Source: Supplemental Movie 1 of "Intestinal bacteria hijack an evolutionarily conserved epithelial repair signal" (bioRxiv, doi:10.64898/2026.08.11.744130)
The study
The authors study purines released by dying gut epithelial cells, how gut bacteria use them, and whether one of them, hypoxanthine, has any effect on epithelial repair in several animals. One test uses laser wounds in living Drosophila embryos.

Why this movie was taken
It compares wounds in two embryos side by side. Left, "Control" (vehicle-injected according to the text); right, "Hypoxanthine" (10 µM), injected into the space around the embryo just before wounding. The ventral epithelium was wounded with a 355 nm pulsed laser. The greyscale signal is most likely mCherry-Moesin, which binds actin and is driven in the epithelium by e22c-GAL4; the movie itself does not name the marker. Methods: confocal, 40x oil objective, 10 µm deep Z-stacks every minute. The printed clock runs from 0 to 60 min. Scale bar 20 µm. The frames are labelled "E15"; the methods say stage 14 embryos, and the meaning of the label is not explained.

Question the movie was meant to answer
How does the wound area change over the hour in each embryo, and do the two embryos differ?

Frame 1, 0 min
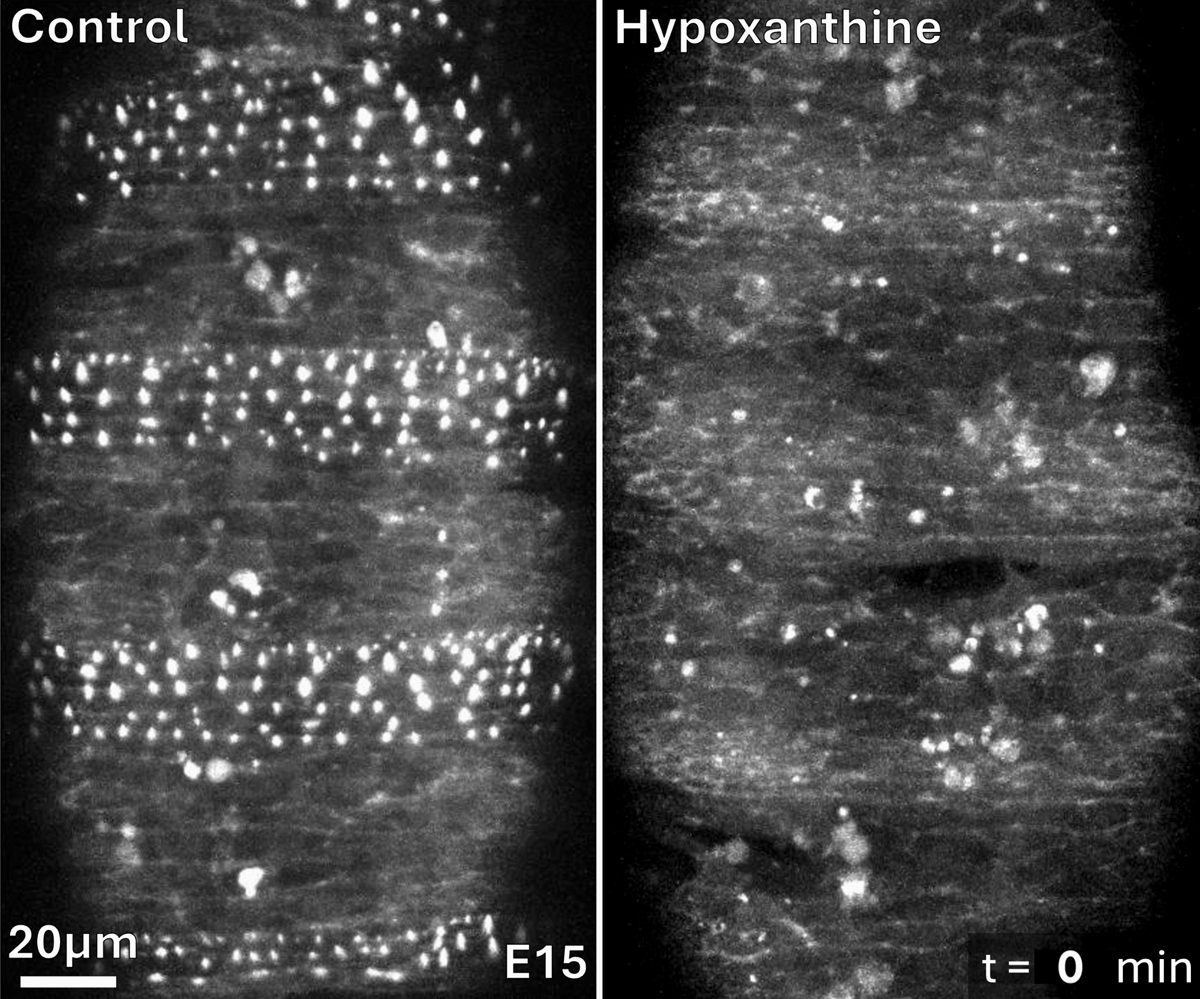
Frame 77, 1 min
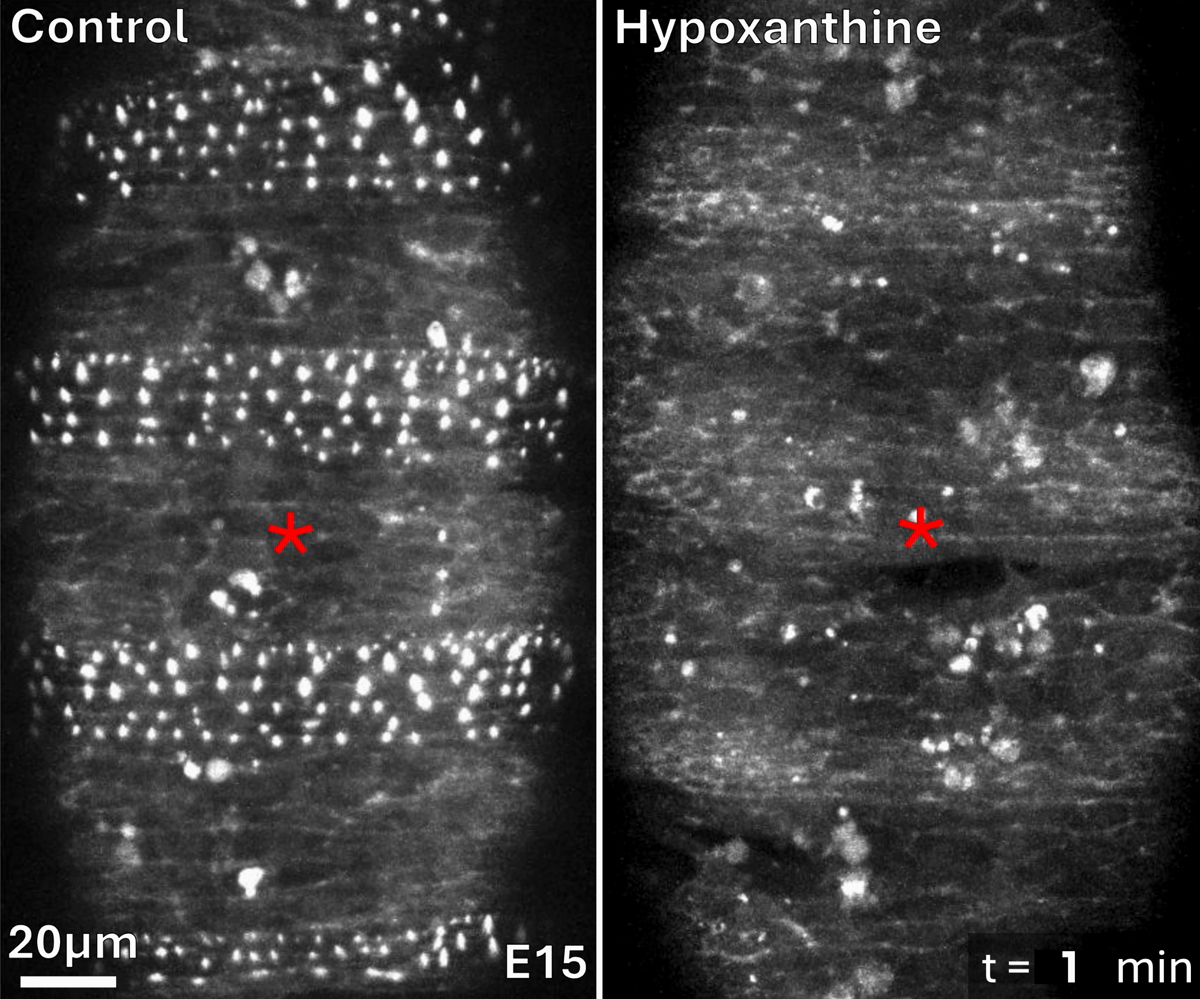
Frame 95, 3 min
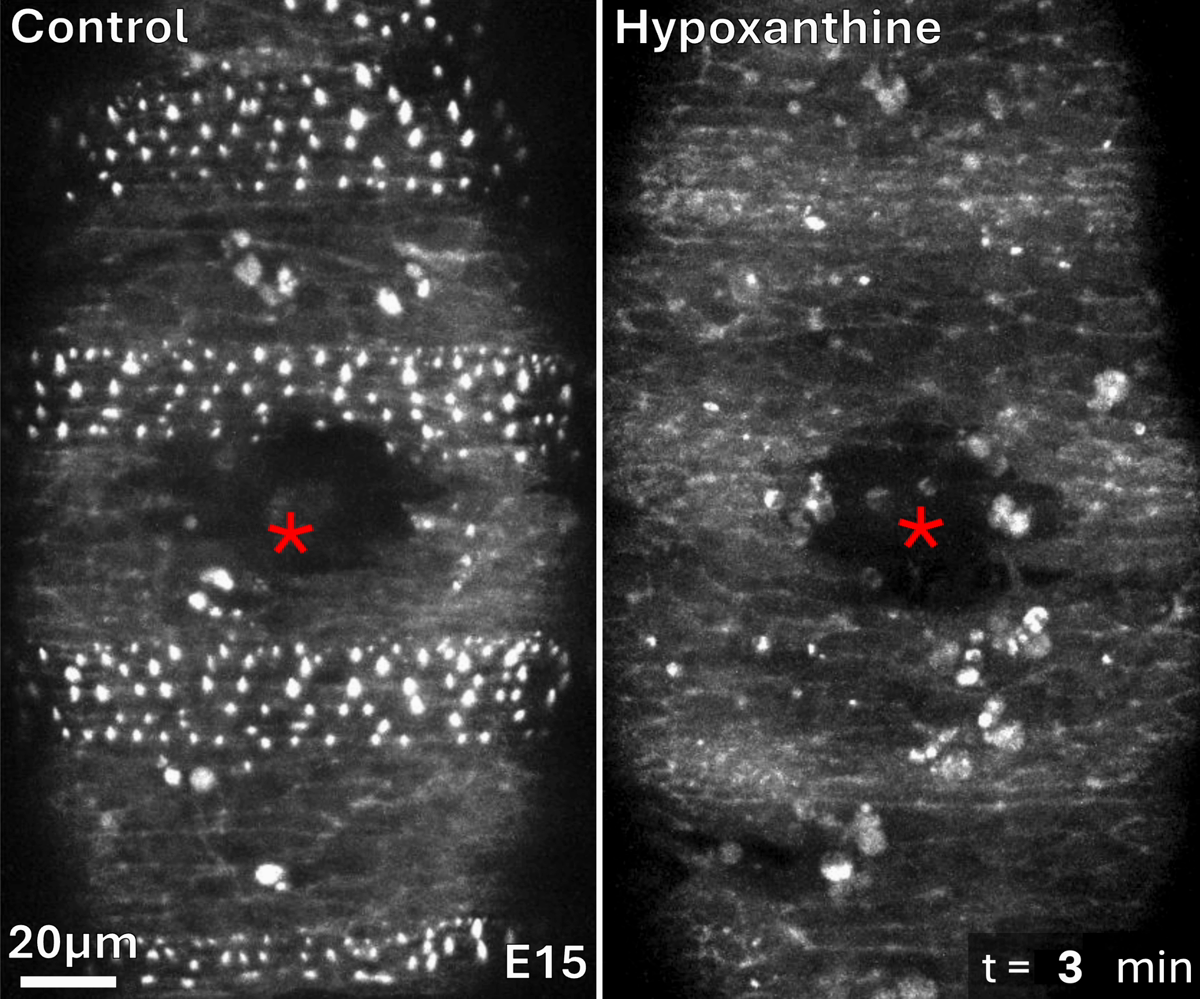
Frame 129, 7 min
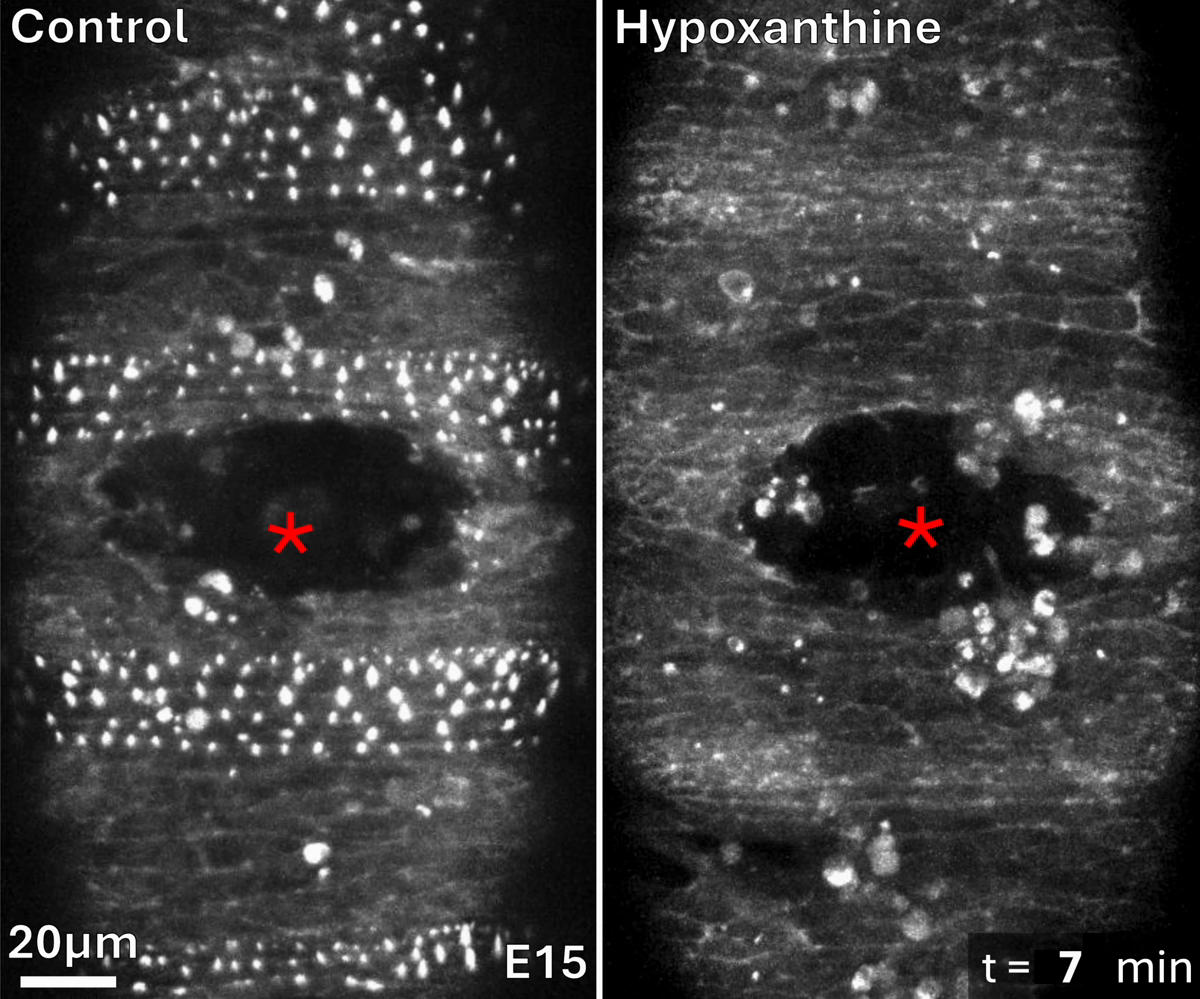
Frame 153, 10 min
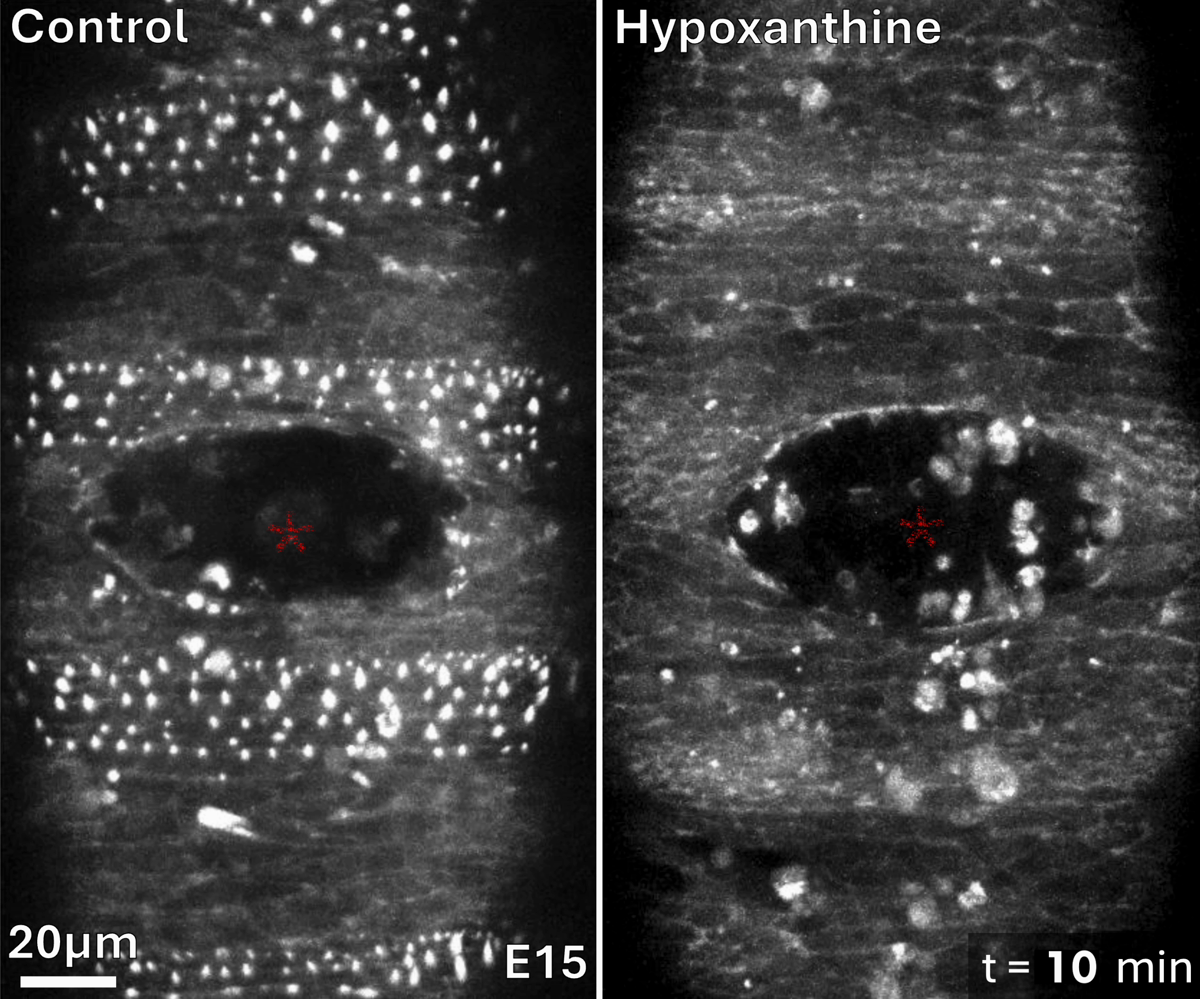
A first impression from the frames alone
Denticle precursors mature during healing, exposing a probable age mismatch. Seen: scattered puncta and faint lines at 0 min become ordered rows by 40-60 min, including in the wounded segment, while the control has crisp belts from the start. Established: apical actin precursors sharpen as the late embryo develops. Inference: the treated embryo is younger and patterning continues through injury. Age could account for part or all of the faster closure, and accelerated patterning by hypoxanthine cannot be excluded.

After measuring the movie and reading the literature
Treated and control embryos probably differ in age
In a movie of two wounded fly embryos, the hypoxanthine-treated one was still assembling the actin dots that precede its belly denticles while the control had them before wounding, so this pair is probably not matched for age and its difference in healing cannot be put down to the drug alone.

What could not be tested comes first: there is one embryo per condition, no gut view, no z-stack and no stage-matched control. The claim is about this pair only.

The belly of a late fly embryo carries belts of denticles, each seeded by an actin-rich dot. Published work describes these as largely unpolarised blobs at stage 14 and as defined, backward-pointing structures at stage 15 (PMC4890672). By that clock the two embryos seem to differ in age.

The treated embryo starts with faint lines and scattered puncta and has rows of dots by 40-60 min. Local contrast rises in 2 of 2 unwounded belts (0.33 to 0.57; 0.32 to 0.52) but not in the 2 gaps between belts, nor in any of 3 control belts, which start at 0.81-1.02. I added a test for a cut-off apical surface: on a curved embryo some lateral position should show dots at the start. None of 10 lateral bins did, contrast rose in all 10, and all 10 ended below the control's starting values at the same position. Late treated dots are wide across the body (0.80-0.84), whereas control dots are long along it from the start (1.13-1.15).

Some results weaken this. Counts of clear dots also rose in 3 of 3 control belts. Early treated shape is uninformative, since gap puncta looked the same. Ignoring position, 4 of 10 late treated bins exceed the lowest control bin, and 9% of late treated dots exceed the control's median. Beside the wound, dots rise on 2 of 2 flanks at one threshold but 1 of 2 at a lower one.

The best explanation, about 80% likely, is a younger treated embryo in which normal assembly continued. Because injection was immediately before wounding, the drug is unlikely to have caused the initial gap.

The wounds also differ in position. By hand-read ellipses the treated wound shrinks to 13% of its 15-min area and the control to 51%. Age, position and drug are confounded here, but that age affects closure is untested. I found no direct comparison of stages 14 and 15; the nearest statement compares embryo with larval disc. The group result, n = 5 per arm, is not tested.

Fig. 4K prints the pair and lets a reader see the difference; the passages found do not discuss it, and Methods say stage 14 while panels say E15. Fig. S7 contains no embryo wounds. Denticle maturation is ordinary. The useful addition is a caution and a remedy: score predenticle contrast and shape in the existing ten embryos and use it as a covariate.

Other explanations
1. Apical surface outside the stack at the start or focus improving (about 7%). For: depth of projection unknown; macrophage sharpness tests a deeper plane. Against, new test: in a curved embryo a cut-off apical surface should still show dots at some lateral position, but 0 of 10 lateral bins started above 0.39, contrast rose in 10 of 10, and gaps did not rise.
2. Display scaling or marker expression (about 3% as whole cause). Against: contrast is local, belt background is flat (88 -> 88, 77 -> 79), and late shape differs.
3. Tissue tension: treated cells and dots stretched sideways (about 3% for the whole; could contribute to shape). For: early gap puncta are wide too. Against: gap puncta become round while belt dots stay wide and gain contrast.
4. Hypoxanthine removed mature denticle actin before imaging (about 3%). Against: injected immediately before; dots then build up as in normal development.
5. Wounding triggers sharpening (about 2%). Against: 2 of 2 unwounded belts sharpen; 0 of 3 control belts gain contrast.
6. Same stage, natural variation (about 2%). Against: 10 of 10 matched bins below the control start after an hour.
Separate and compatible: hypoxanthine speeds patterning on top of an age gap (cannot tell, perhaps 5%).

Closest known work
PMC4890672 (opened), nearest: predenticle blobs at stage 14 become defined and polarised at stage 15. Same: the developmental series. Differs: no wound, no drug. Left as new: only that this published treated/control pair appears to lie at different points of the series.
PMC9616804 (opened): same wound method, all stage 15; cut belts realign in 1-2 h. Differs: no stage comparison, no maturation from faint lines.
PMC3994776 (opened): stage 14 ventral laser wounds; no stage comparison in the passages read.
PMC12731943 (opened): healing slower at later stages, but embryo against larval disc, not stage 14 against 15.
PMC3071738 (opened): stage 15 precursors at posterior cell edges.
Searches for stage 14 v 15 closure speed found no direct measurement.

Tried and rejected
Low-threshold spot density did not show maturation: line fragments count as spots. Early treated punctum shape was dropped as evidence, because gap puncta had the same shape. Automatic wound outlines failed for the treated embryo after about 20 min; hand-read ellipses were used. My earlier claim that flanks mature at the pace of remote belts is withdrawn: flank counts are small and one depends on threshold. My earlier statement that treated at 60 min had simply not reached control at 0 min is narrowed to position-matched contrast and late shape. Focus, background, saturation and repeated frames were checked. Raw depth, macrophage number and tension were not measured.

